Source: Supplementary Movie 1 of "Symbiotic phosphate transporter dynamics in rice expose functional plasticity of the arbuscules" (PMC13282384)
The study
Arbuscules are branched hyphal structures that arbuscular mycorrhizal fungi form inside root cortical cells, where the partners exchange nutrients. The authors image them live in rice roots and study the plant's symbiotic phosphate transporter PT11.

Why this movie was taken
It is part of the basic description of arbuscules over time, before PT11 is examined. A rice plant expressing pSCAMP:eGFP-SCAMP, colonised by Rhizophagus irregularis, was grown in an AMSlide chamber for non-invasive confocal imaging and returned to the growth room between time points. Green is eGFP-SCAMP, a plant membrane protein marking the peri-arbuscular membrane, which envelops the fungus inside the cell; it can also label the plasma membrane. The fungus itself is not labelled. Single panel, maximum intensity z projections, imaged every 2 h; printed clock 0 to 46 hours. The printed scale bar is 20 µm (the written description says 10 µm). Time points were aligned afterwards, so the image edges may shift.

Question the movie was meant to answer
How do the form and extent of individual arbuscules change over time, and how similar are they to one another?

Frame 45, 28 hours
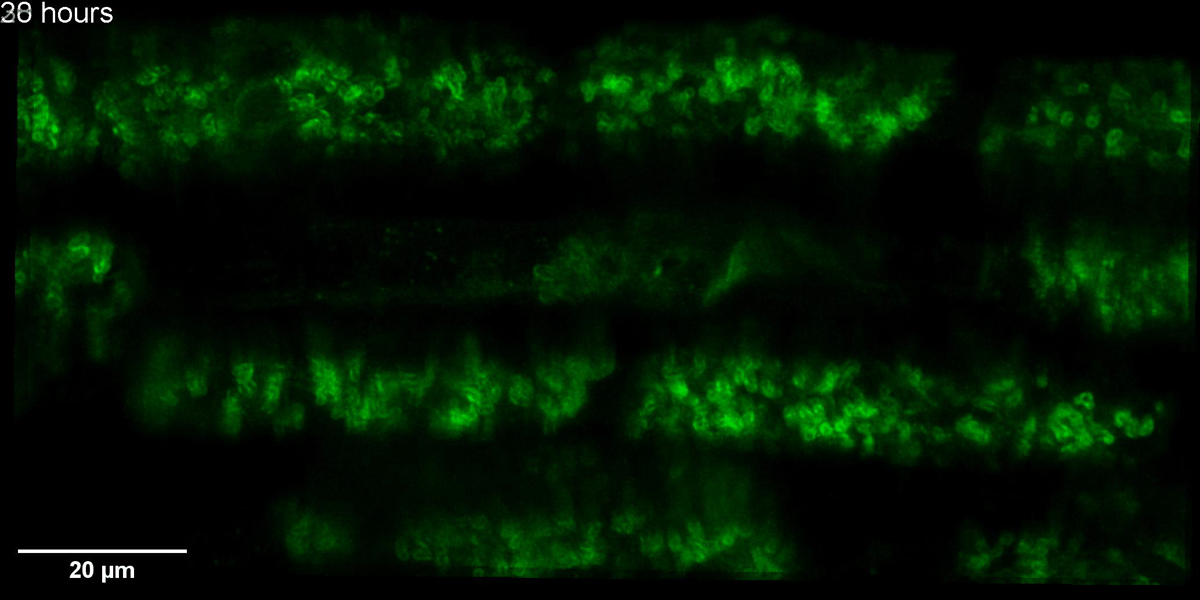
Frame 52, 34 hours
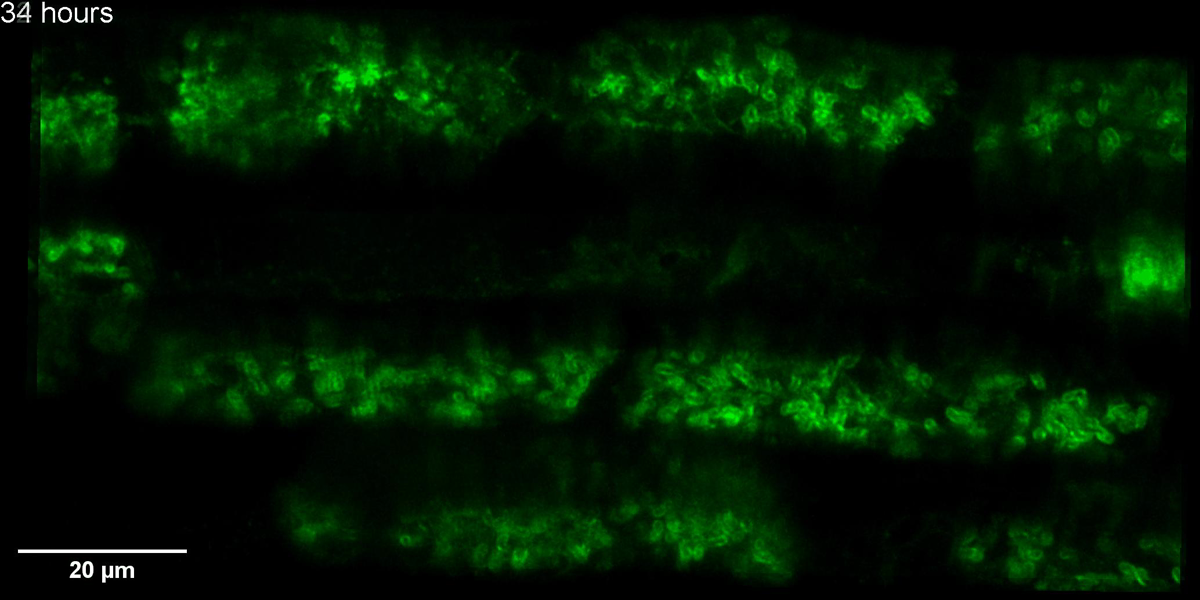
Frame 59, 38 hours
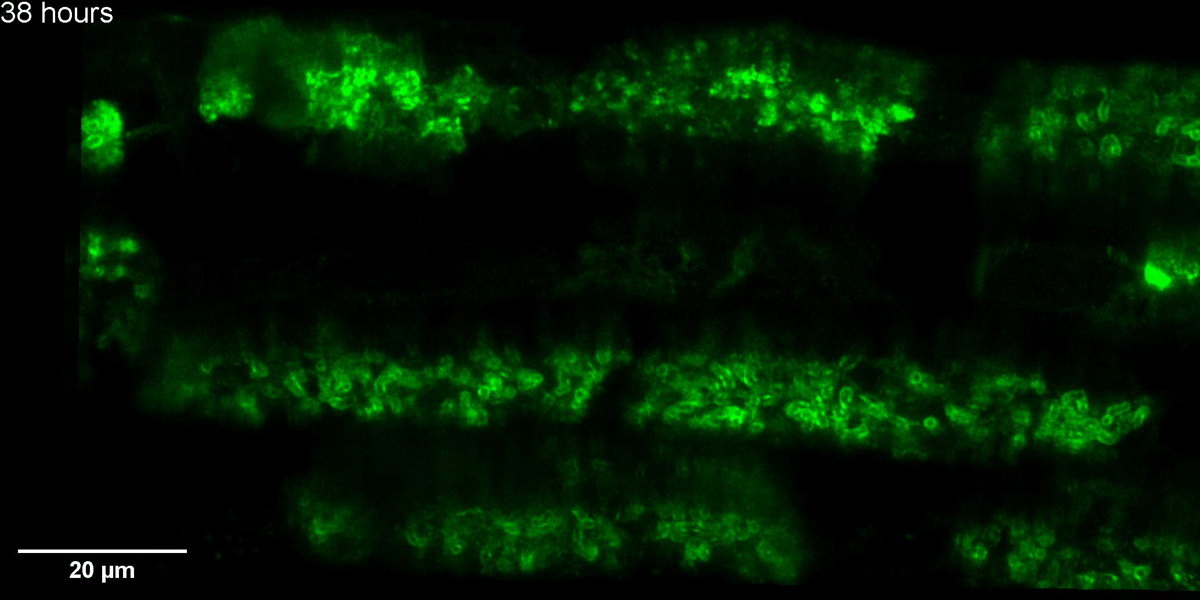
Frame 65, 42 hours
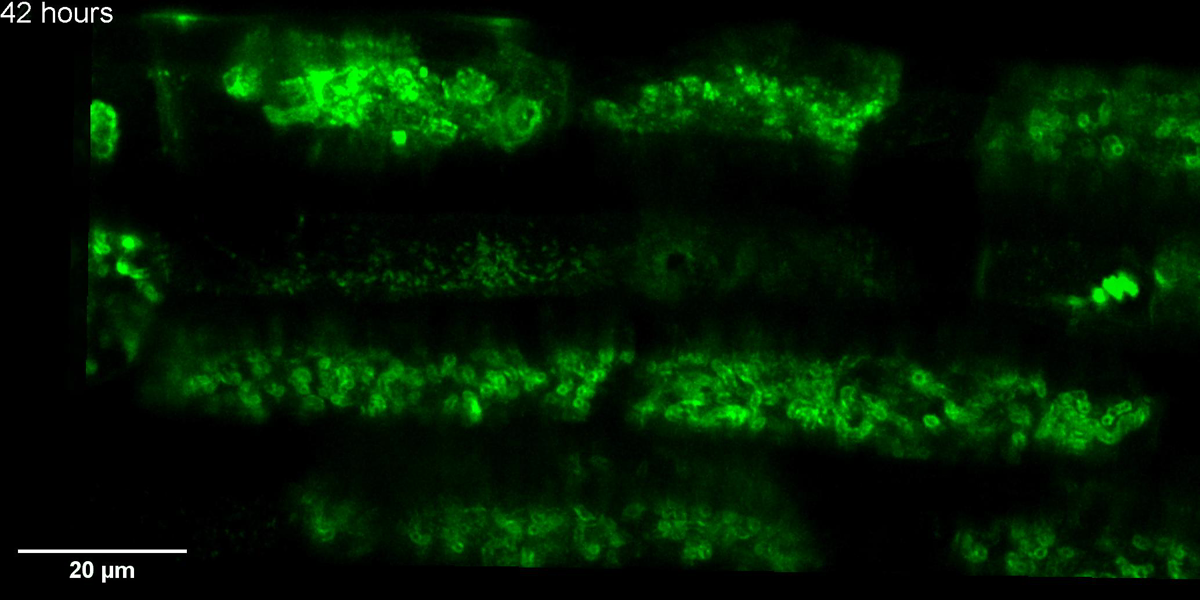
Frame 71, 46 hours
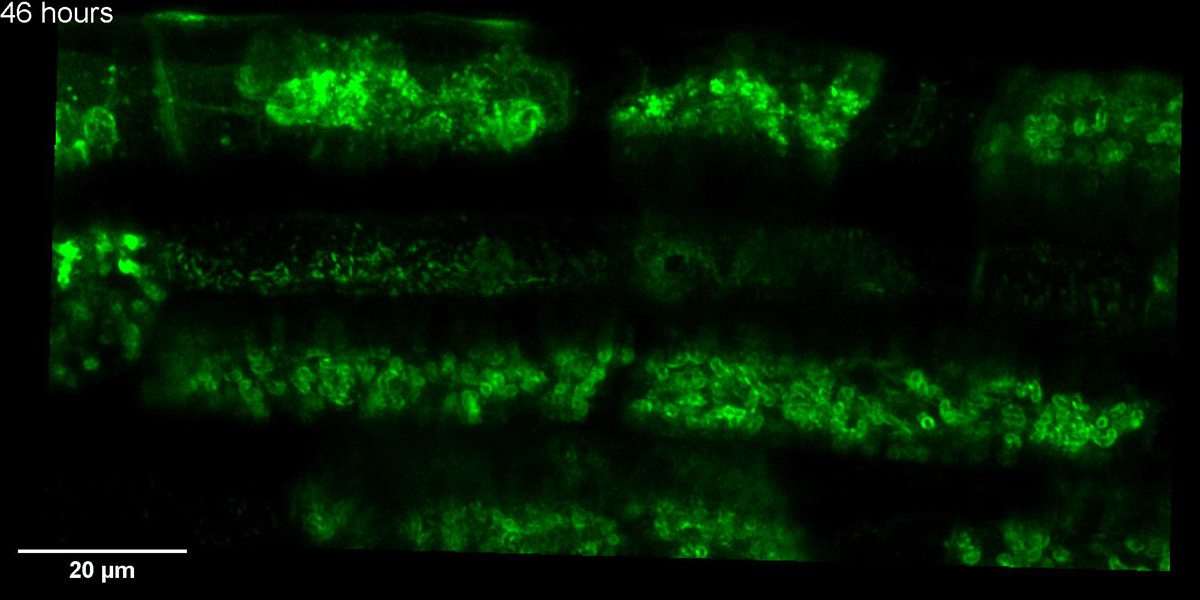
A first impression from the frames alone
The emptied cell fills with eGFP-SCAMP puncta that become short, curved, lengthwise elements 16-20 h after its arbuscule has withdrawn. Frames show a nearly dark vacated space at 34 h, many puncta at 36 h, almost none at 38 h, then a crowded field at 40-42 h that turns worm-like and runs mostly along the cell axis by 44-46 h. SCAMP proteins are known to label plasma membrane, trans-Golgi network and early endosomes. The build-up comes after most peri-arbuscular membrane has gone, so it is late for simple retrieval of that membrane. It could be delayed recycling, a reset of the secretory system, or preparation for recolonisation (inference). Depth clearly matters, because the signal vanishes at 38 h and returns at 40 h, but the shape change from round to elongated is harder to explain by depth alone.

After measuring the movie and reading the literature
One cell's leftover membrane spots stay put
In one rice root cell whose fungal arbuscule had collapsed, membrane-marker spots were hardly ever refound between two-hourly images until about 32 h, but from 36 to 46 h about 40-60% were refound in place; nine collapsed cells in five other movies did not show this, and the claimed change from round to elongated was not found.

When an arbuscule collapses, the rice cell keeps strands of cytoplasm and bright spots of the membrane protein SCAMP. The first reader saw a late wave of spots fill the emptied middle cell and turn worm-like, and suggested recycling or a reset of secretion.

The crowding is real, but most of the story is not supported. Only every third frame is a real time point. Spots were already dense earlier: 90, 90 and 93 per 1000 um2 at 20, 26 and 32 h, against 93 and 91 at 36 and 40 h and about 125 at 42-46 h. Median aspect ratio is 1.67 at 36 h and 1.70 at 46 h (p = 0.45), and orientation at 44-46 h is not above chance. Between 28 and 44% of late spots lie where the arbuscule was never seen. Depth or signal changes contribute: the dim 34 h and 38 h images correlate weakly with the brighter ones after them, though matching single spots barely supports this.

What does change in this one cell is position memory. With the number of spots equalised and the arbuscule excluded, 13-20% are refound two hours later at 16-28 h, against 13-16% in flipped controls; from 36 h the figures are 37, 40, 50 and 58%, against 18-23%. Whole-field correlation agrees (0.12-0.23, then 0.50-0.60) and fades to control level over about ten hours. The healthy arbuscule below gives 0.78-0.85 as a positive control.

It did not repeat. In 9 collapsed cells from the other five movies, no cell held a correlation above 0.4; the nearest, in Movie 5, reached 0.37, 0.26 and 0.27. A second collapsed cell in Movie 1 gave one high interval (0.51, few spots) and no sustained field. Most were measured for a shorter time after collapse began, so the count neither confirms nor refutes a late stage.

The source paper names the spots in late collapse, and marks this cell only as collapsed; Figs 2, 3, S8 and S9 show no time course of spots. The AMSlide paper calls the spots highly mobile and, after bleaching, not replenished. Left as new is a late, stationary field in one cell.

The cause is untested. Stationary bodies do not fit ordinary motile trans-Golgi or endosomes, so the first reader's reading is unlikely. Either the same bodies stop, or a second cortical or wall-bound structure comes into view. Projections with one marker cannot separate these, and I lean slightly to the second.

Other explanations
1. A second, stationary cortical, plasma-membrane or wall-associated structure enters the projected volume as depth and signal change. For: dim 34 h and 38 h images with brighter images between; remnant also brightens; no repeat in 9 cells. Against: lower arbuscules hold brightness. About 0.5; not separable from the switch without z-stacks.
2. Autofluorescent or wall-bound deposits. For: immobility. Against: pattern changes within about 10 h; eGFP channel. Untested. About 0.1.
3. First reader's reset of secretion, delayed recycling or preparation for recolonisation. For: SCAMP family biology (general knowledge). Against: spots are not late; the late ones hold position for hours, unlike ordinary motile trans-Golgi or endosomes; 28-44% lie outside the arbuscule footprint; dense spots occur in an apparently unhosted Movie 2 cell. About 0.1.
4. Motion blur as the source of elongation: unlikely, about half the objects hold position and elongation does not change.
5. Interpolation or compression artefact: unlikely for the stability, but it does affect which frames may be read as time points.

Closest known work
Nearest, PMC11808451 (AMSlide, 2024; opened, passages read): same reporter, fungus and chamber. SCAMP punctae are indicative of collapsed arbuscules, 'highly mobile' at 1 min intervals, appear over a 12 h collapse, and show no eGFP recovery 4 h after bleaching ('stable pool ... not being replenished', meaning no new protein, not fixed position). Left as new: in one cell, a late field that holds position for hours. It cites Kobae and Fujiwara (its ref. 49) for punctae and mobility; not found in open search, not read.
PMC13282384 (source; opened): names the spots, does not follow them.
PMC6558636 (VAPYRIN bodies; not opened, abstract only): small mobile bodies in colonised cells, other protein, not collapse.
PMC6224560 (opened, word search only): no SCAMP match.

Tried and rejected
Round-to-elongated change, two segmentations: no significant change. Lengthwise order at 44-46 h: not above chance. Onset at 36 h: rejected, dense spots earlier. Vacated area only: rejected.
Repeat elsewhere (correlation vs flipped maximum): Movie 2 three regions 0.08-0.21 vs 0.06-0.27; Movie 3 0.13-0.16 vs 0.05-0.06; Movie 4 0.10-0.21 vs 0.10-0.14; Movie 5 upper cell 0.07-0.25 vs 0.07-0.12, lower-left cell 0.16, 0.37, 0.26, 0.27 vs 0.05-0.09 (intermediate, the nearest to a repeat); Movie 6 three cells 0.07-0.30 vs 0.06-0.14. Movie 1 right-middle cell 0.17, 0.51, 0.20, 0.30 vs 0.21, 0.15, 0.09, 0.16: one high interval (40-42 h) with only 15 spots, not sustained; spot matching there 0.39, 0.19, 0.28 vs null maxima 0.21, 0.19, 0.26. Top-left cell 0.41, 0.31 vs 0.30, 0.23.
A check returned nothing; a check repeated it smaller, but its top scores in Movies 2 and 5 sit on the printed scale bar, so I rely on a check for those movies.

